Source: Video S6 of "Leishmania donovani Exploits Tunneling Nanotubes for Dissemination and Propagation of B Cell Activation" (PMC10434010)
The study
The authors purify B cells from mouse spleens, expose them in culture to amastigotes (the mammalian-host form) of the parasite L. donovani, strain LV9, and study how cells and parasites interact. Splenic B cells include two main subsets: marginal zone B cells, with high complement receptor CD21, and follicular B cells, with low CD21.

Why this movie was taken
It is one of a pair comparing the two subsets with the parasite. By file order this one should show marginal zone B cells; the file has no label, so the subset is not fully certain. It is a single-panel live view, with red and green fluorescence over a grey transmitted-light image. Green should be amastigotes labelled with the membrane dye PKH67, as elsewhere in the paper. Red outlines the round cells; its marker is not stated for this movie (possibly a B cell surface stain such as IgM). Frame interval, total duration and scale are not given.

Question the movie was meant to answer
How do B cells of this subset behave in the presence of the parasite, and does their surface or shape change?

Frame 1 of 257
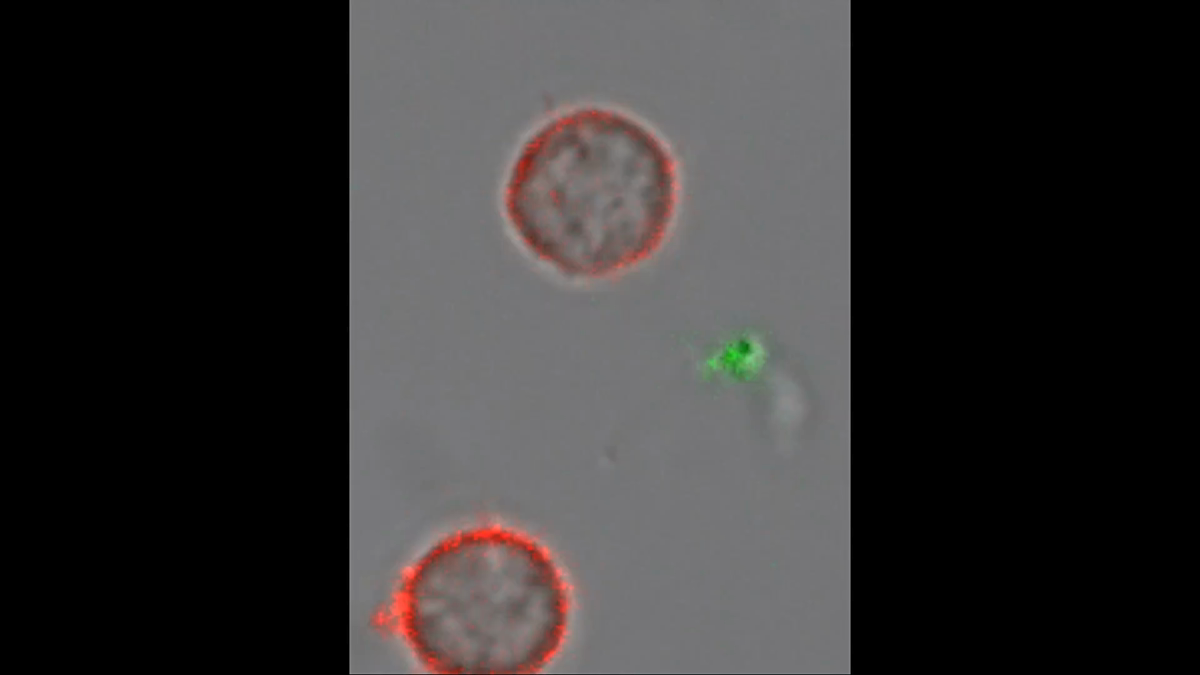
Two splenic B cells and a small group of *L. donovani* amastigotes share the field, and neither B cell body touches the parasites. Each B cell is a small lymphocyte whose surface carries the antigen receptor and, in the marginal zone subset that this movie probably shows, abundant CD21, which binds complement-coated particles. In the spleen, marginal zone B cells are placed to capture blood-borne antigen (PMC5461100). The amastigote's flagellum is short and immotile (PMC6615630), so an encounter depends on drift or on B cells moving or extending membrane. The experiment asks whether the parasite's presence changes B cell shape or the distribution of surface molecules.

Both B cells are round and look unpolarised, with the surface marker (identity not stated) around most of the rim and little inside, as expected for a plasma membrane protein. The upper cell labels about half as strongly as the lower one, which already carries a small marker-rich protrusion on the side away from the parasites; this could be a ruffle, a uropod-like tail or attached debris. The PKH67-labelled body, about a third of a B cell wide, is joined to a paler body. A marker-positive speck lies between the lower cell and the parasites, and a very faint strand runs from it toward them, so a fine membrane process may already be present although its origin is not visible.

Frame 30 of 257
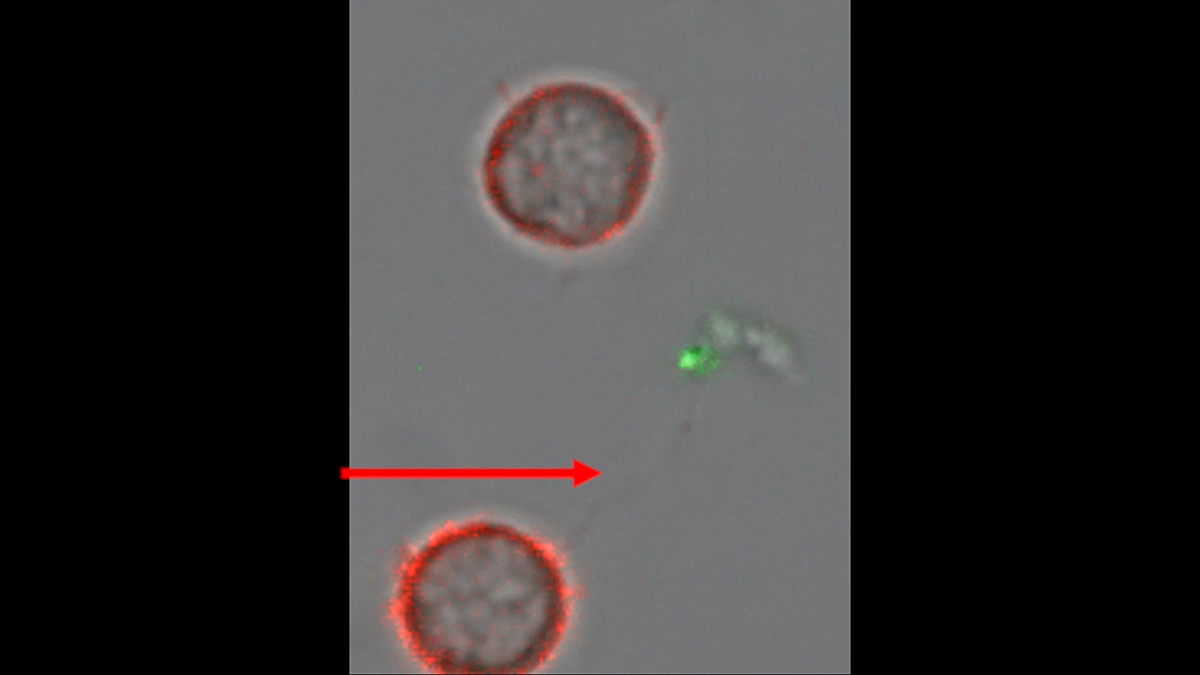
The lower B cell has a very fine membrane process reaching almost to the parasites, so its membrane spans most of the gap that its body leaves. The authors' arrow points to this thread, which leaves the cell's parasite-facing side, runs for about one cell diameter and carries a faint marker-positive speck. Beyond the speck a fainter stretch continues toward the *L. donovani*, so the speck is a point on the thread rather than its tip, and the remaining gap is small. The thread changes position from image to image, which suggests a flexible filopodium or nanotube-like extension, probably actin-supported. A speck and faint strand were there at the start, so the process has probably come into focus rather than grown anew, and directed sensing is unproven.

Meanwhile the marker-rich protrusion on the opposite side of this cell flattens into the rim by mid-interval, favouring a dynamic ruffle over fixed debris. The upper B cell stays round but bears short hair-like projections. The parasite group turns and bends, with PKH67 briefly marking the adjoining pale bodies as well, as expected of several linked amastigotes.

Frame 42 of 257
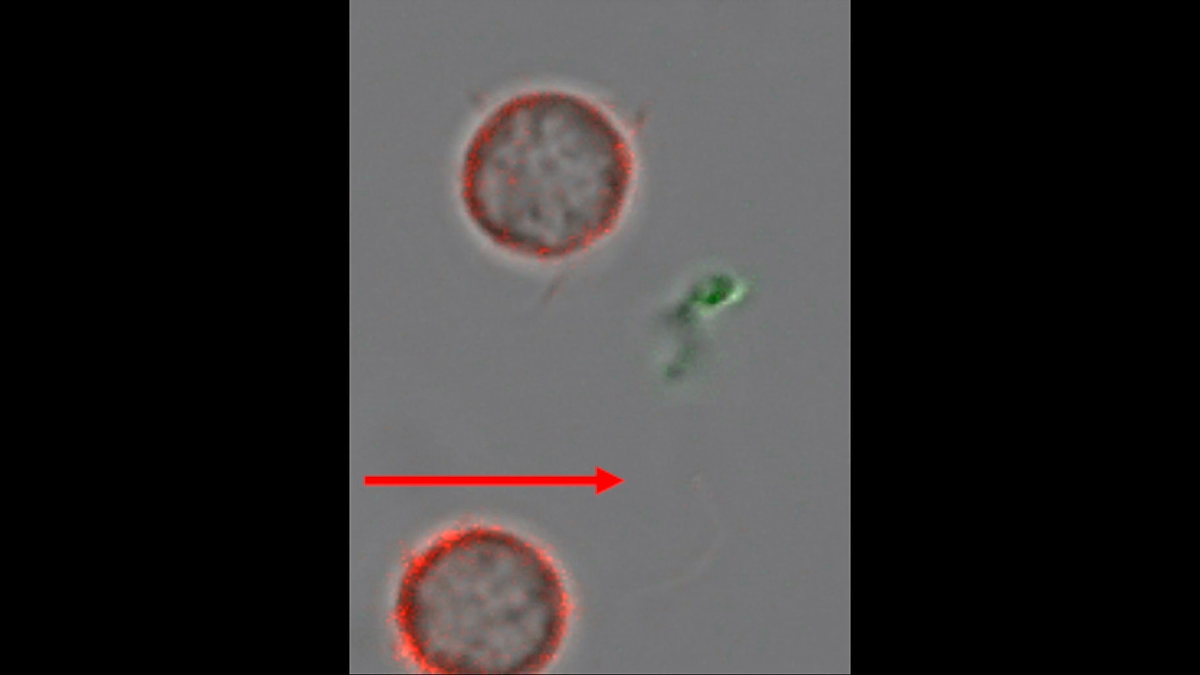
The lower B cell's long process reaches the edge of the *L. donovani* cluster in projection, then bends away without holding it, so it behaves as a flexible tether or probe rather than a stiff spike. In the first displayed image it curves up from the cell's flank until its end meets the margin of the PKH67 signal; whether the two truly touch, or only overlap in depth, cannot be told. In the next it has bowed outward into a wide arc, with its faint marker-positive tip nearly half a cell diameter from the parasites. The visible thread now traces about 1.2 cell diameters; it may have lengthened or simply lie more fully in focus. Such a thin, bendable strand fits a nanotube-like membrane extension, and Brownian motion or flow could swing it as easily as actin. Any contact was therefore brief and did not become adhesion.

The upper B cell shifts slightly but stays round, carrying its hair-like projections with it, and a marker-positive one on its underside becomes clearer. The parasite cluster reorients into two linked bodies, both with PKH67 but unequally. Neither B cell body contacts it or visibly redistributes its surface marker.

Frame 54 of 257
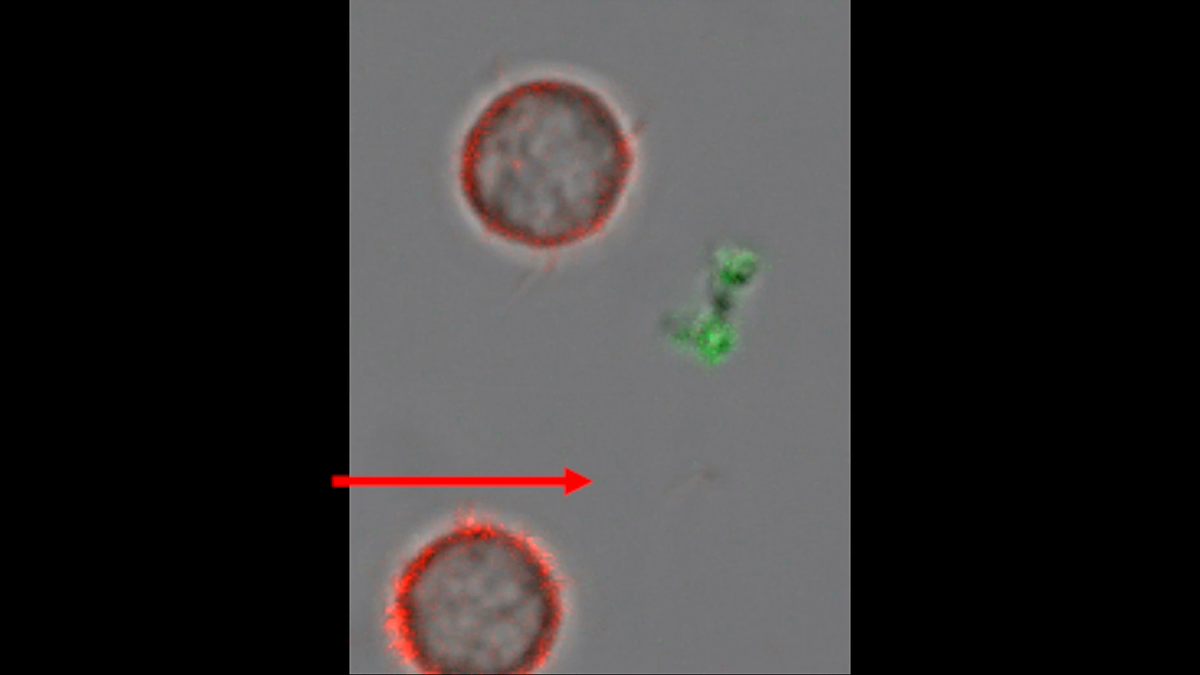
The lower B cell keeps remodelling its surface at fine scale without its body touching the parasites. A small marker-rich tuft rises from its upper rim, and the side facing the *L. donovani* becomes more ragged, while the bump on its opposite shoulder flattens. This probably reflects short-lived microvilli or ruffles driven by cortical actin; lymphocyte microvilli are known to be dynamic and actin-supported (PMC7516127), and unstimulated B cells also make surface protrusions (PMC11502673), so it need not be a response to the parasite. The marker still surrounds the visible rim, with no cap forming.

Its long process mostly leaves the focal plane: first only a faint stretch shows, then a short piece near the tip, roughly where the tip lay before. That argues for swinging in depth rather than retraction.

The amastigote cluster tumbles as a linked, bending group, bringing a second strongly PKH67-positive body into view beside paler material, probably at least three joined bodies. The upper B cell stays round with its projections. Each image is held for several frames, so the abrupt steps do not mean bursts of movement.

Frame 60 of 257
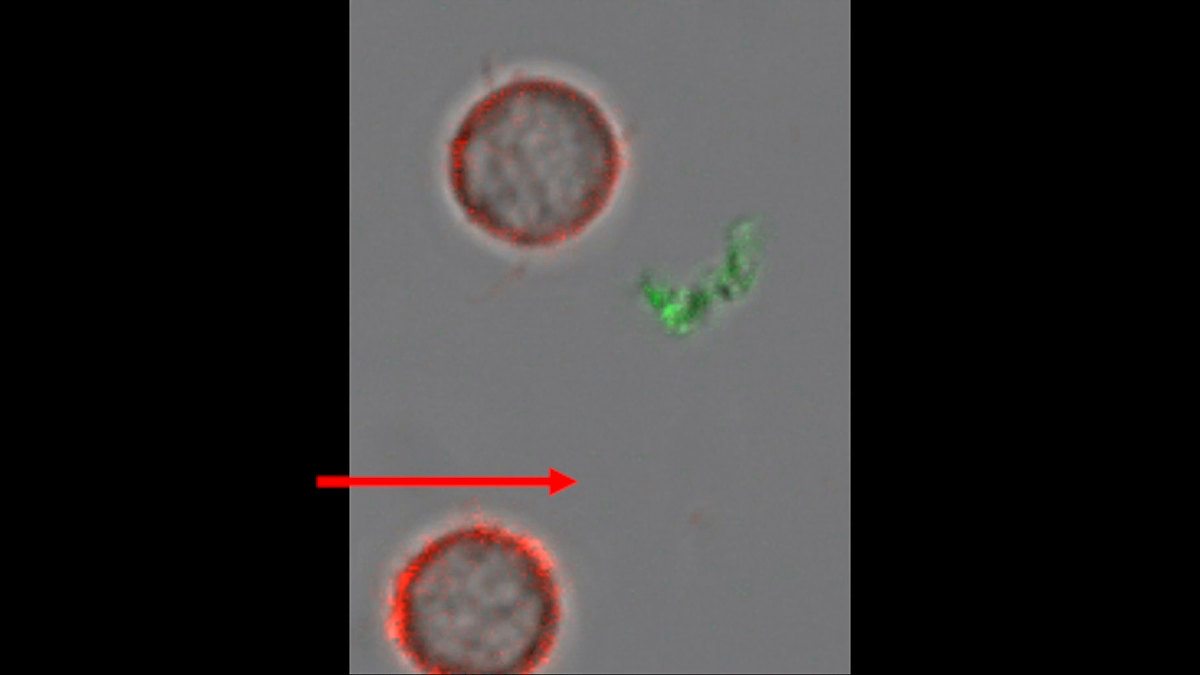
The amastigote cluster drifts closer to the upper B cell in one displayed step. Its nearest end is now about two fifths of a cell diameter from that cell, compared with a little over half before. The cluster also opens into a bent chain with PKH67 along both arms, so the bodies are probably joined by flexible links, although rotation in depth could add to the change. Brownian motion or flow would explain this approach, since no B cell process is seen reaching the parasites.

The upper B cell itself shifts slightly away and stays round. Its underside process is clearer, faintly marker-positive and about a third of a cell diameter long, but it points away from the cluster, again arguing against directed sensing.

The lower B cell's upper tuft becomes more diffuse while its rim stays labelled. Only a faint marker-positive speck, probably part of its process, remains visible, now farther from the cluster.

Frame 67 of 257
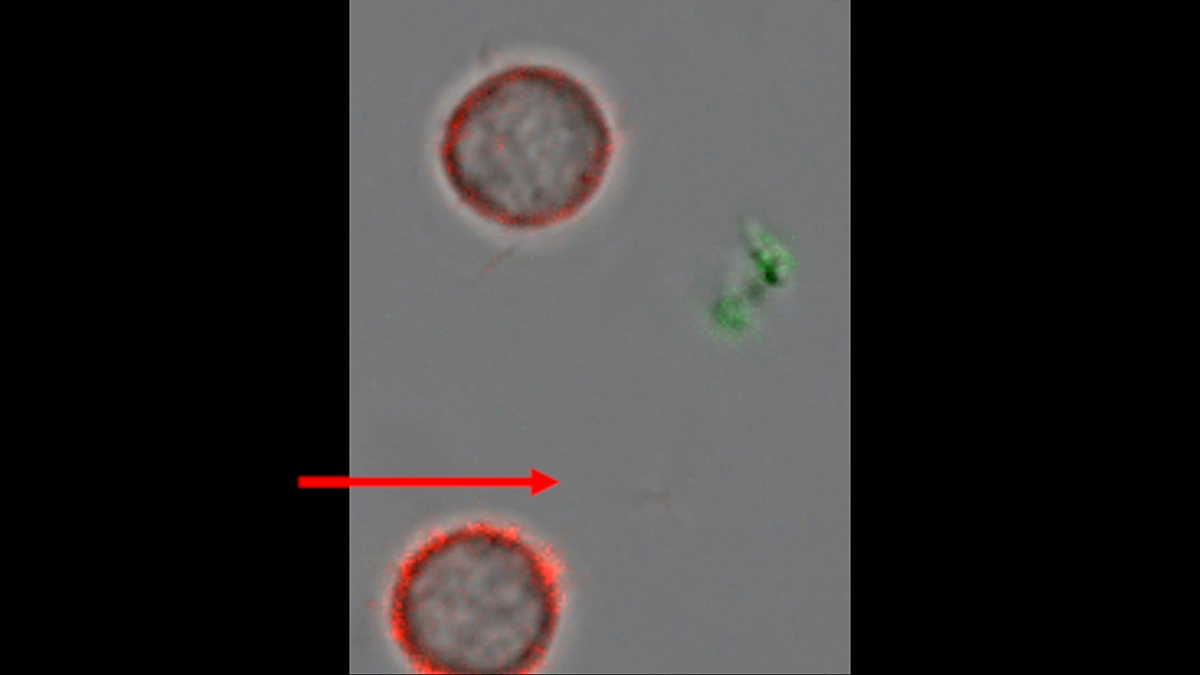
The amastigote cluster drifts away from the upper B cell, undoing its recent approach. The gap roughly doubles to a little over four fifths of a cell diameter, in two displayed steps, partly because the B cell itself shifts away in the second. Nothing holds the parasites, and this reversal fits passive Brownian motion or flow better than attraction. The bent chain also turns and folds more compactly, leaving two PKH67-positive ends around a dark middle; the weaker, blurred lower end suggests tilting out of focus rather than dye loss.

The upper B cell stays round and carries its underside process along, confirming attachment.

On the lower B cell, the upper tuft subsides while a small marker-rich bulge forms on the parasite-facing shoulder and persists. It is probably another local ruffle, since the marker still surrounds the visible rim without a cap. A short curved stretch of its long process reappears near the earlier tip speck, supporting movement in depth over retraction.

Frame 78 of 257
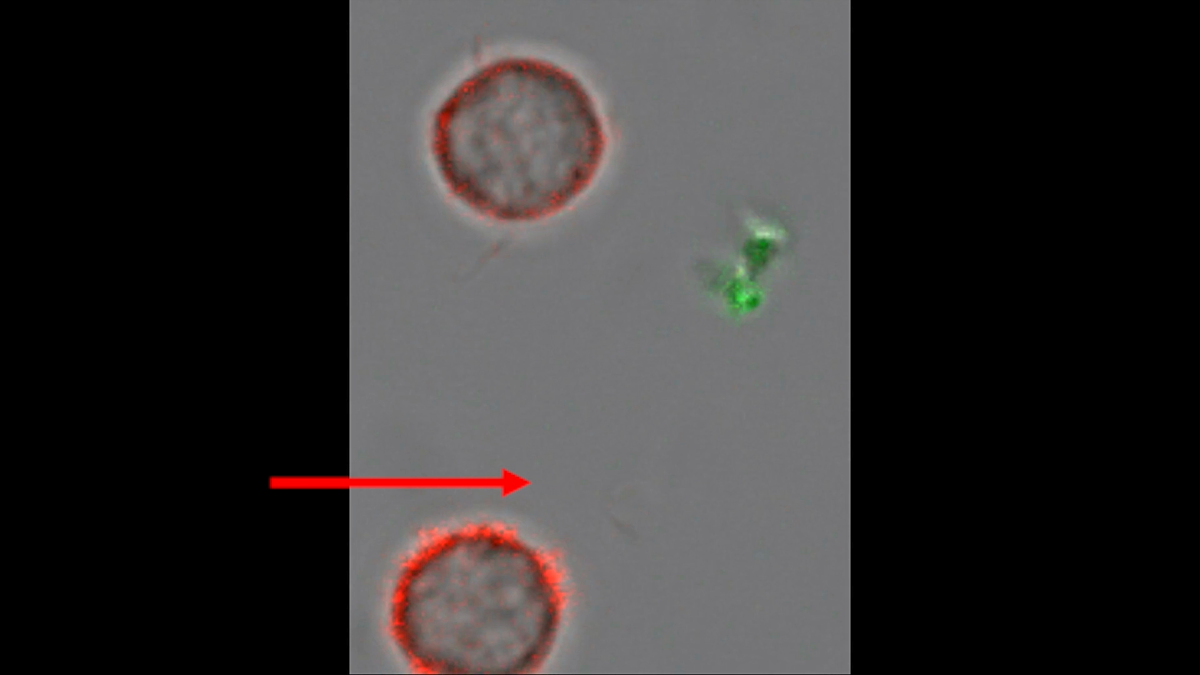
The lower B cell's surface becomes more ruffled, in one displayed step. Marker-rich membrane now stands out as a broad, ragged fringe over its top, and the parasite-facing bulge persists as a second tuft, with a thinner-labelled stretch between them. The upper tuft that subsided earlier has effectively returned, so this is probably continuing actin-driven turnover of microvilli or ruffles. The labelling is less even than before, but separate tufts on a still-labelled rim do not make a cap, and the fringe is not confined to the side facing the parasites.

A faint curved piece of its long process now lies closer to the cell. Swinging or curling could explain this as well as partial retraction, since its base is not visible.

The amastigote cluster turns, and its lower end regains sharp, strong PKH67 signal, supporting tilt over dye loss. Its distance from the upper B cell barely changes. That cell drifts slightly with its processes attached and develops only a slight corner on its far side.

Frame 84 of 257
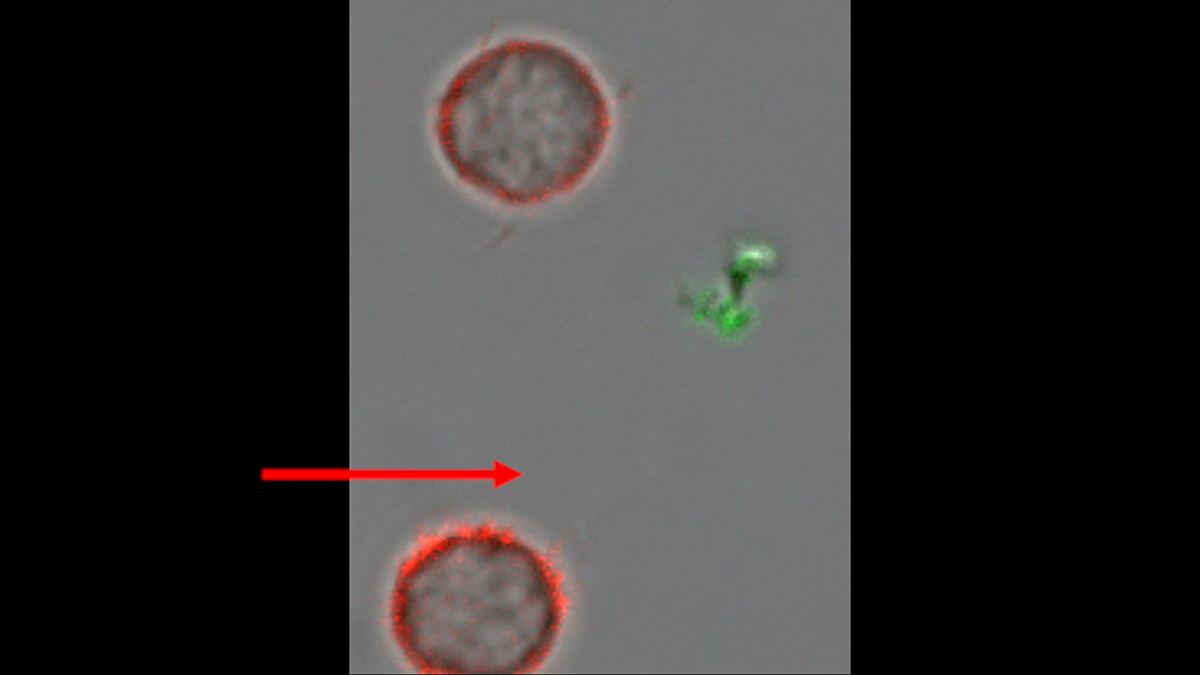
The amastigote cluster keeps tumbling as a loosely jointed chain and stays out of reach of both B cells. In one displayed step it unfolds again, showing a dark link between its two ends, while a side arm that was mostly pale now carries clear PKH67 signal. Rotation through the focal plane explains this better than dye transfer, and it supports at least three joined bodies. The cluster drifts slightly toward the lower B cell as the upper one shifts the other way, as expected of unattached objects in Brownian motion or flow.

The upper B cell loses its slight corner and stays round. A short, faintly marker-positive process now stands out on its parasite-facing half but points past the cluster; a speck lay nearby before, so the cell probably rolled it into focus.

The lower B cell keeps its ragged, marker-rich fringe, so this ruffling persists beyond a single image, still without a cap. Its long process is no longer visible where it was, but a short, very faint thread now lies against the parasite-facing shoulder, probably part of the same process curled in close to the cell or swung partly out of focus.

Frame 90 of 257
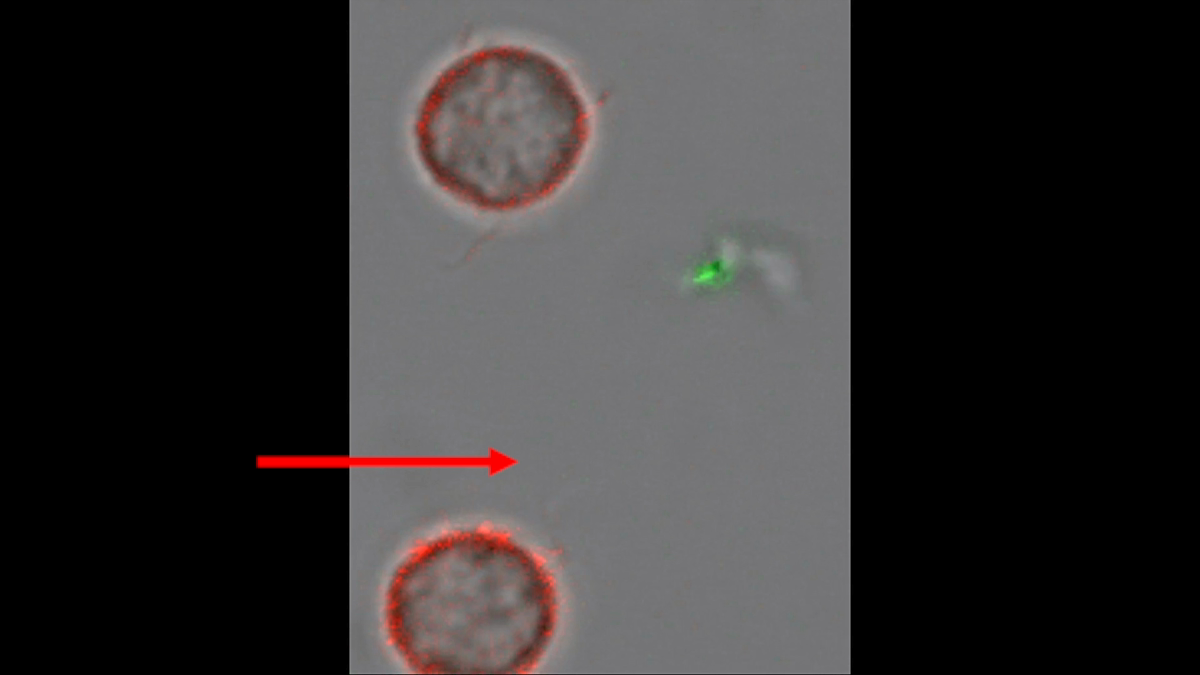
The amastigote cluster keeps rotating freely, and neither B cell catches it. In one displayed step, PKH67 shrinks to a sharp streak in one body, while the neighbouring bodies become pale and blurred. The chain has probably tilted so that much of it lies outside the focal plane; dye loss is unlikely, since PKH67 has faded and returned in earlier tumbles. The cluster ends slightly farther from the lower B cell and about as far from the upper one as before, giving no sign of attraction.

The lower B cell's broad, ragged fringe settles into a lower rim with a few small marker-rich tufts, and its parasite-facing flank smooths except for a short spike at the shoulder. This fits reversible ruffling, still without a cap. A very faint thread runs outward from beside this spike, probably the near part of its long process, which would place its base at the parasite-facing shoulder.

The upper B cell stays round. Its underside process now shows as a longer, curved, faintly marker-positive thread of roughly two fifths of a cell diameter, through growth or better focus, still pointing away from the parasites.

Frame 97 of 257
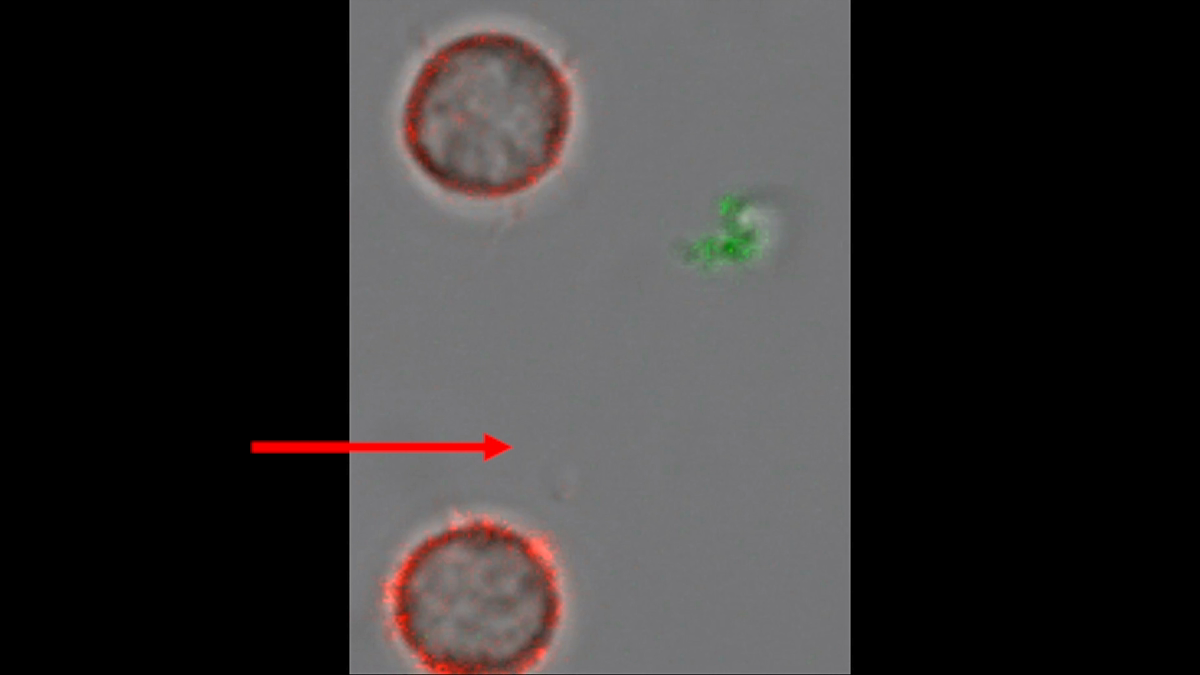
The upper B cell rolls as a whole, and this swings its processes around rather than any of them steering. In the second of two displayed steps, the far-side hair, the parasite-facing process and the underside thread all shift around the rim in the same sense, by roughly 15 to 20 degrees. The last two also fade or look shorter, probably by tilting out of focus. The cell stays round.

This cell and the amastigote cluster drift the same way, so the gap stays near nine tenths of a cell diameter, as slow flow or stage drift would produce. The cluster folds its pale arm inward while PKH67 reappears across two joined bodies, dimmer and grainier, again consistent with tilt.

On the lower B cell, ruffling shifts: marker-rich membrane thickens on the parasite-facing shoulder and also on the opposite flank, so it is not directed at the parasites. A faint thread, then a small curled piece, appears off that shoulder, probably its long process, which would argue against complete retraction.

